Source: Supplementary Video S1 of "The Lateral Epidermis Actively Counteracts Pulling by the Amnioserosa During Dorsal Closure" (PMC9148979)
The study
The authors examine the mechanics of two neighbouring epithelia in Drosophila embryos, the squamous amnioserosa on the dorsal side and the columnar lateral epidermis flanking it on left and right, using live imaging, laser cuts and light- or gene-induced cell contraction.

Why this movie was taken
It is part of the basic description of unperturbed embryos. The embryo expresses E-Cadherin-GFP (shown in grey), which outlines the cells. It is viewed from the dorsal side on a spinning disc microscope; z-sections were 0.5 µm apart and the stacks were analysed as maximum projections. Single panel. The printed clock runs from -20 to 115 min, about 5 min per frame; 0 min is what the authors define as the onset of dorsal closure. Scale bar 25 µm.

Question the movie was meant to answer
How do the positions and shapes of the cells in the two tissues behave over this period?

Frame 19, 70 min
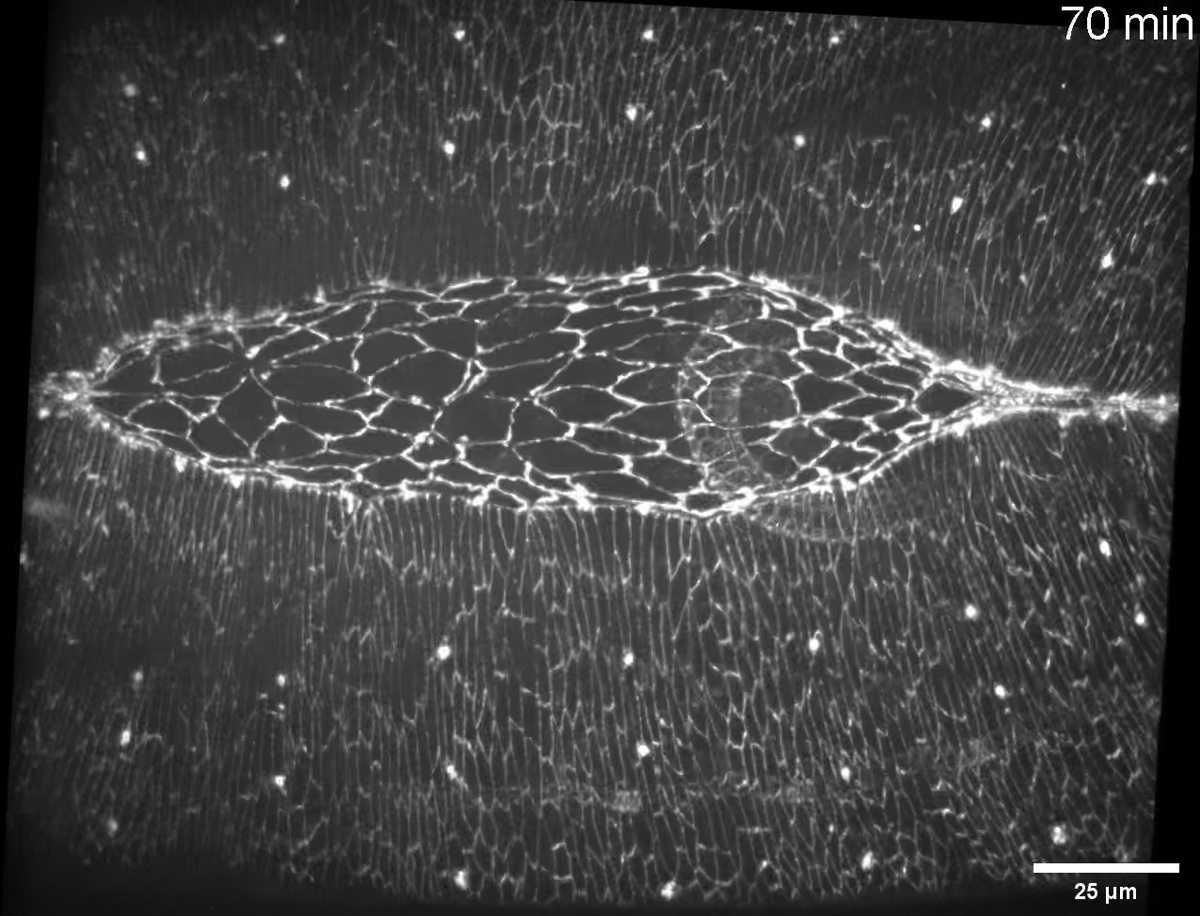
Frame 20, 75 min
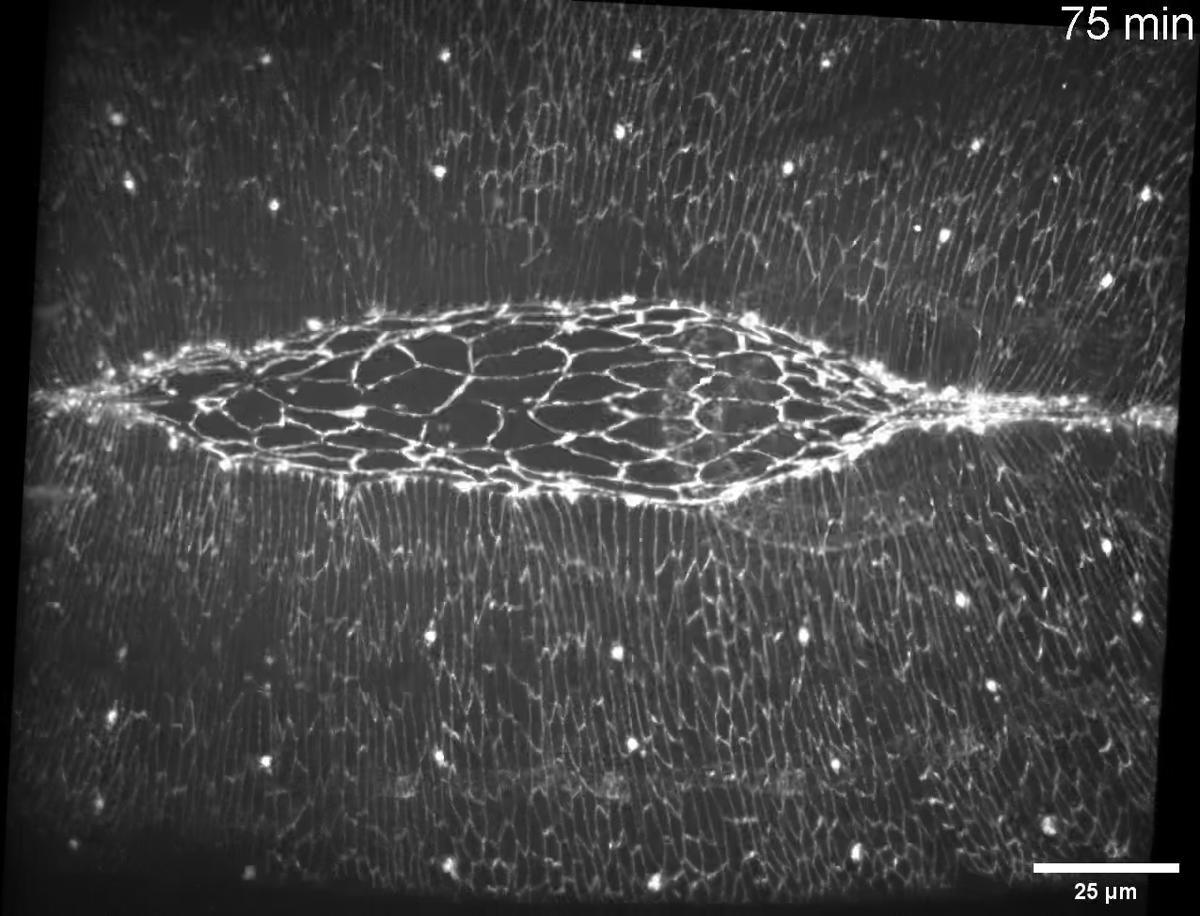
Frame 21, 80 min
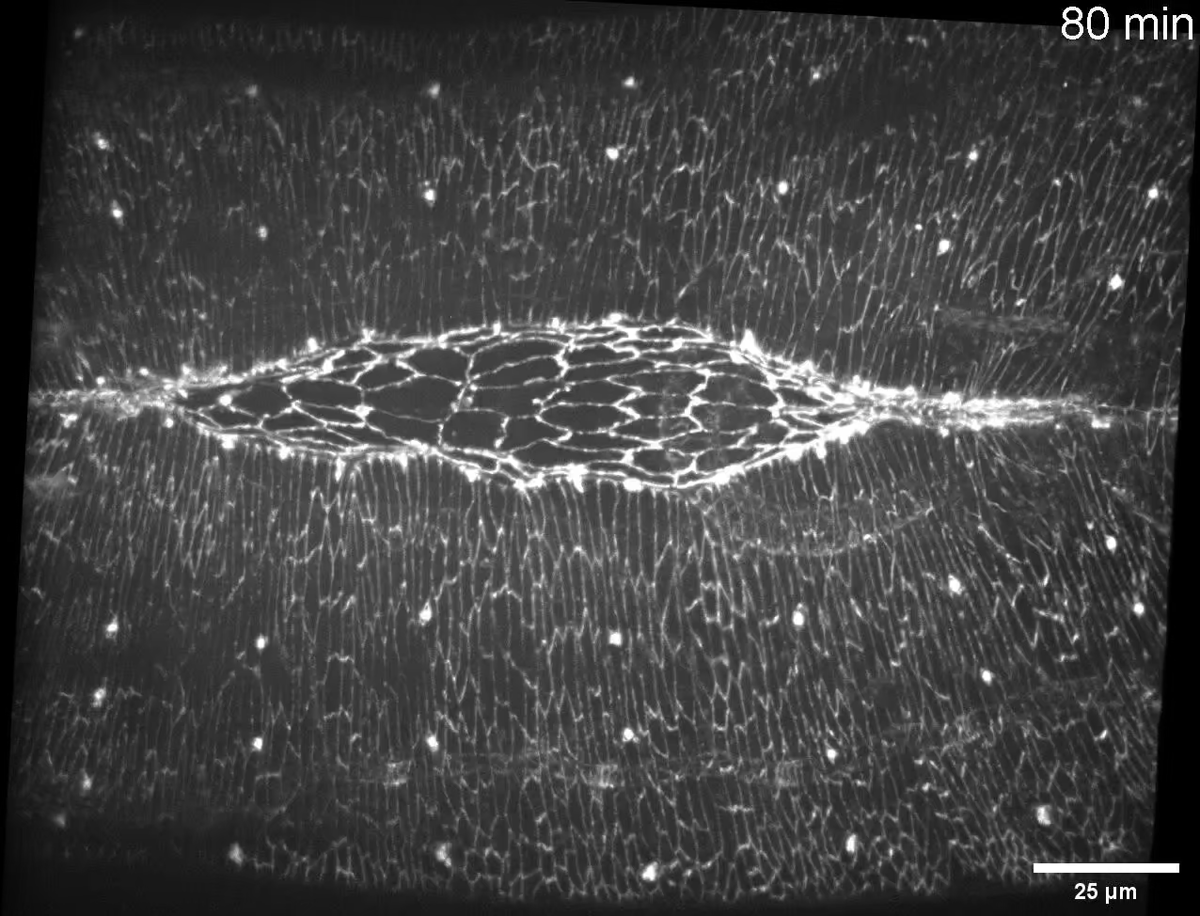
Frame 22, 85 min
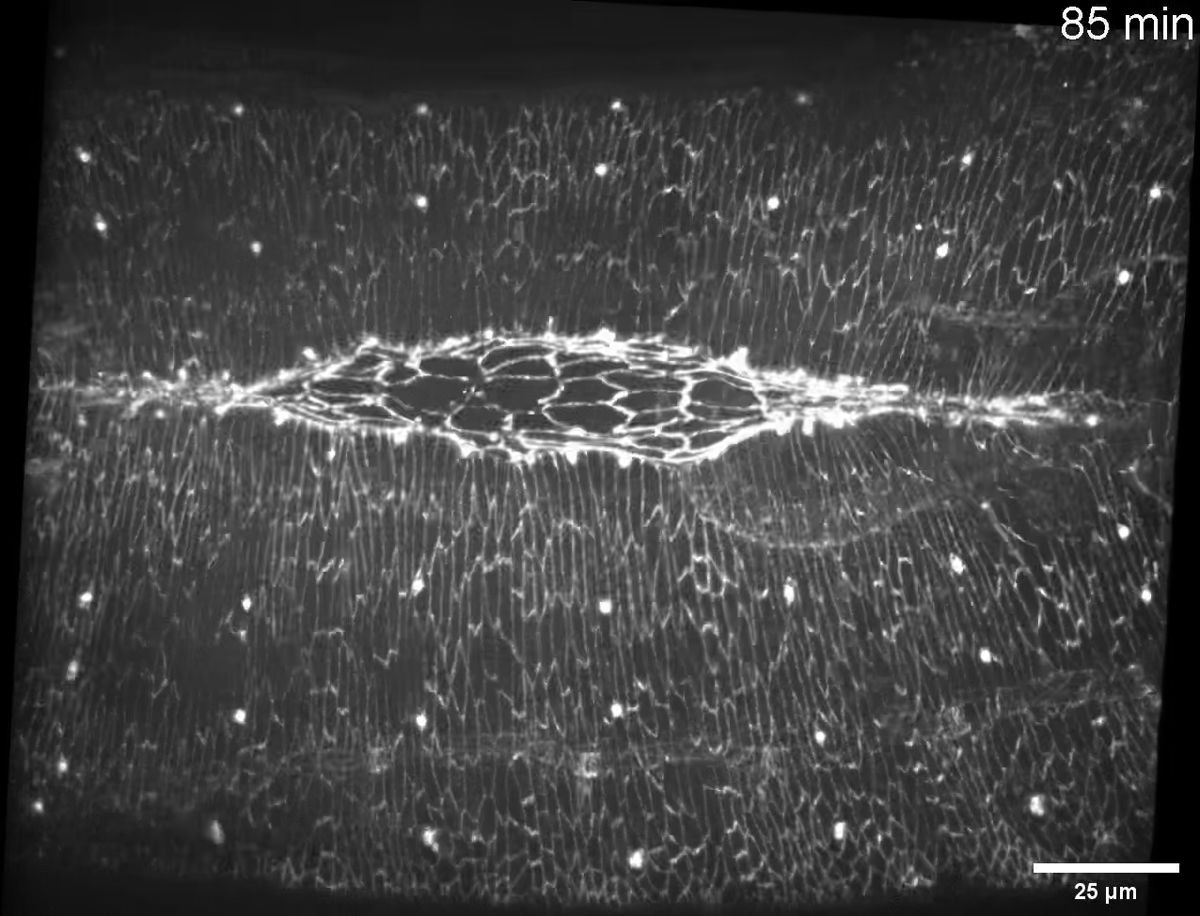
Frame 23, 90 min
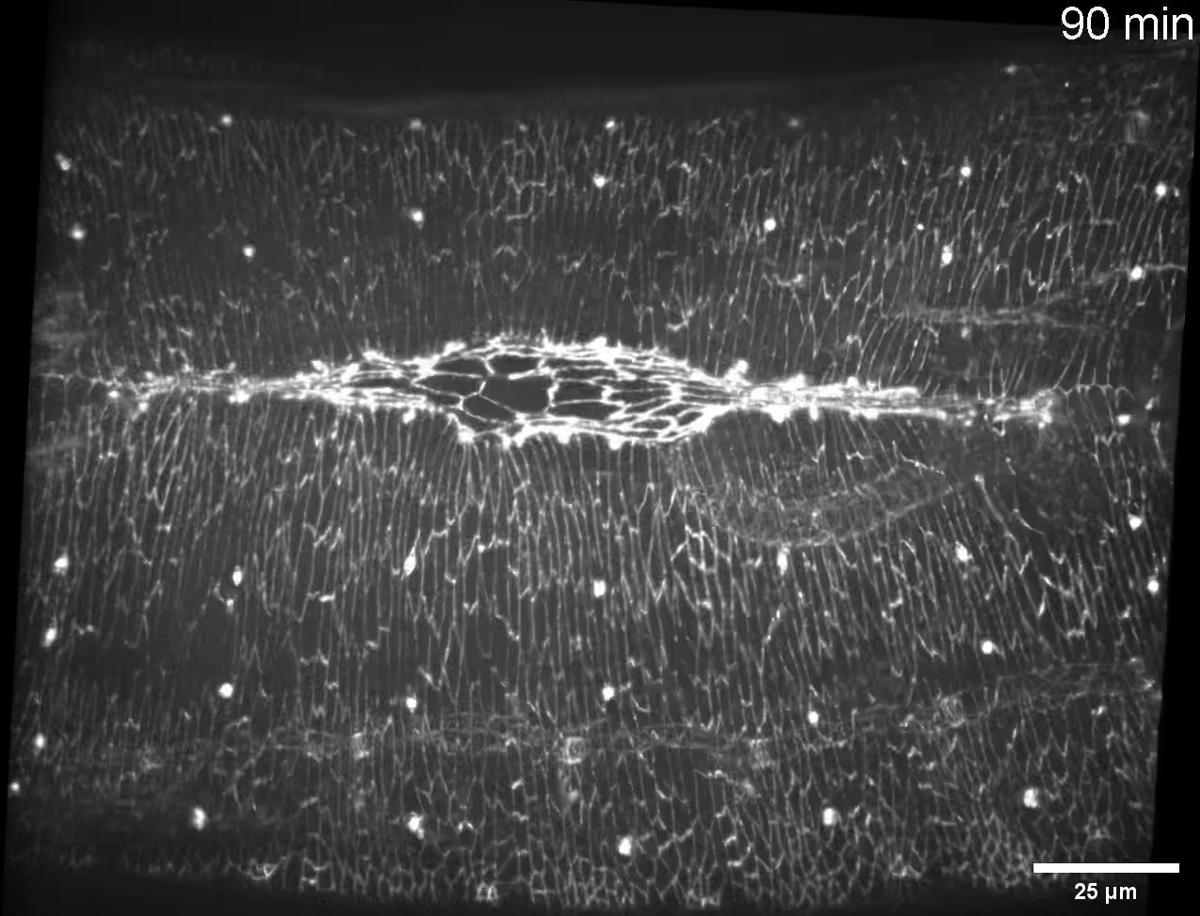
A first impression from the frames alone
Segmentally repeated ring-like nodes join into a continuous chain beneath the epidermis. Seen: around 70-75 min small faint E-Cadherin rings or squares appear at regular intervals (about 35 µm by eye, close to the spacing of the bright epidermal spots). By 90-115 min a thin, slightly wavy line links several of them along the body axis. The notes do not mention it. Known: the tracheal dorsal trunk is an E-Cadherin-rich tube built from segmental units that fuse near this stage. Inference: the chain may be the dorsal trunk and its fusion or branch points, assembling as the epidermis closes. It would then be a deeper, segmental tissue that shows whether internal organs travel with the epidermis or slide beneath it. Gradual entry into the imaged depth could mimic assembly.

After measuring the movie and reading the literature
Breathing tube seen beneath the closing fly skin
Four evenly spaced rings and the fine lines between them, seen under the skin of one closing fly embryo, are most likely the already known main air tube and its segment joints moving along with the skin; whether they assemble then or only become visible could not be decided.

Two tests that would identify this structure, a tracheal marker and the z-stacks, are not available, and the test of why it appears came out mixed. So what follows is a count in one flank of one embryo.

In the last 50 minutes of closure a row of small E-Cadherin boxes and rings appears under the lateral skin. All 4 of 4 nodes I tracked are spaced about one segment apart, 31-36 µm at 80 min and 33-39 µm at 115 min, close to the epidermal spots. Three stand out from 65 min and the fourth from 75 min. They cross unrelated cell outlines, so they probably lie in another plane.

'Join' is not supported: by eye, faint lines already run beside the clearest node when it is first visible, and no gap is seen to close. Nor did I prove that the row merely comes into the imaged depth. All four nodes appear 18-22 µm from the dim edge, which fits entry, but node D had been at 20-21 µm for two frames without signal, three appear in one frame, and the epidermis there was already sharp. My measure of the line could not time it. Nodes A and B widen to about 5 µm and look hollow; C and D do not clearly do so. Widening, rotation and depth cannot be separated.

The best explanation is the tracheal dorsal trunk and its fusion joints, about 88% and 75%. Published work shows E-cadherin at the contact of trunk fusion cells, spreading to neighbouring cells, after meeting at stage 12, and E-Cad-GFP at both new and outer junctions.

Do organs ride with the skin? From 80 to 115 min the nodes moved 9-19 µm dorsally and the epidermal spots 8-21 µm, so mostly yes. Nodes end 2-5 µm left and 0.5-5 µm ventral of a fit to the spots, but the spots themselves miss by about 2 µm rms and up to 4, and one node loses its ventral offset in a quadratic fit. A slip is unproven, and left as anterior is inferred.

The source paper prints these frames unlabelled in Fig. 1B and no tracheal passage was found; Figs 4-6 and Images 1-3 do not help. None of five other movies could test it. The nearest paper already followed trachea and E-Cad::GFP epidermis together and found coupled movement through tendon-cell adhesion. The finding is real, but ordinary anatomy and known behaviour.

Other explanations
On timing: (1) entry or rising visibility of a tube already linked, about 65%: constant edge distance (4 of 4), lines present near B at once, published stage-12 contact; against: sharp epidermis before onset, same-frame onset of 3 of 4, D silent at 19.5-20.7 µm. (2) Real E-cadherin rise or lumen widening at joints in view, about 25%: A and B widen; against: depth uncontrolled. (3) Separate trunk segments joining in view, the first reader's title, about 10%: no gap was ever seen to close. On identity: (4) epidermal sensory organs, tendon cells or grooves, about 6%: segmental period and short strands below nodes (frames 22-28, perhaps tendon cells or transverse connectives); against: nodes lie across unrelated outlines and are joined by an axial bundle. (5) Muscle, nerve or heart, about 5%: the second thin ventral line in frames 24-28 is unidentified; against for the nodes: ring shape, parallel lines, lateral place. (6) Artefact, about 1%.

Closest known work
PMC13260368 (opened; figures not viewed), nearest: trunks shift dorsally with closure with very strong cross-correlation, including embryos with E-Cad::GFP plus btl>CD4::mIFP (Fig. 6, Movie EV9), by adhesion to a shared matrix at segment-border tendon cells; both tissues elongate anteriorly after closure. Same stage, movement and label. Differs: tracheal marker, several embryos; no local offset of joints against epidermal landmarks in the passages read. Left as new here: only that unproven offset. PMC5028017 (opened): E-cad at dorsal-trunk fusion contacts; same structure, different question. PMC4832058 (opened): E-Cad-GFP imaging of fusion-cell pairs turning into tori; same geometry, higher resolution.

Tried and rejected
Orientation fraction for line onset: confounded by epidermal edges. Node width values for A at frames 18-19 and 24: node not visible or threshold failure. Upper flank: faint bundles only at the right end in frames 21-28, no clear row of nodes; it is turned away, so not a fair control. Local affine fits gave up to 6.6 µm slip for C but have few degrees of freedom; the leave-one-out null does not secure it. Entry as proven cause of appearance: rejected as unproven after a check.

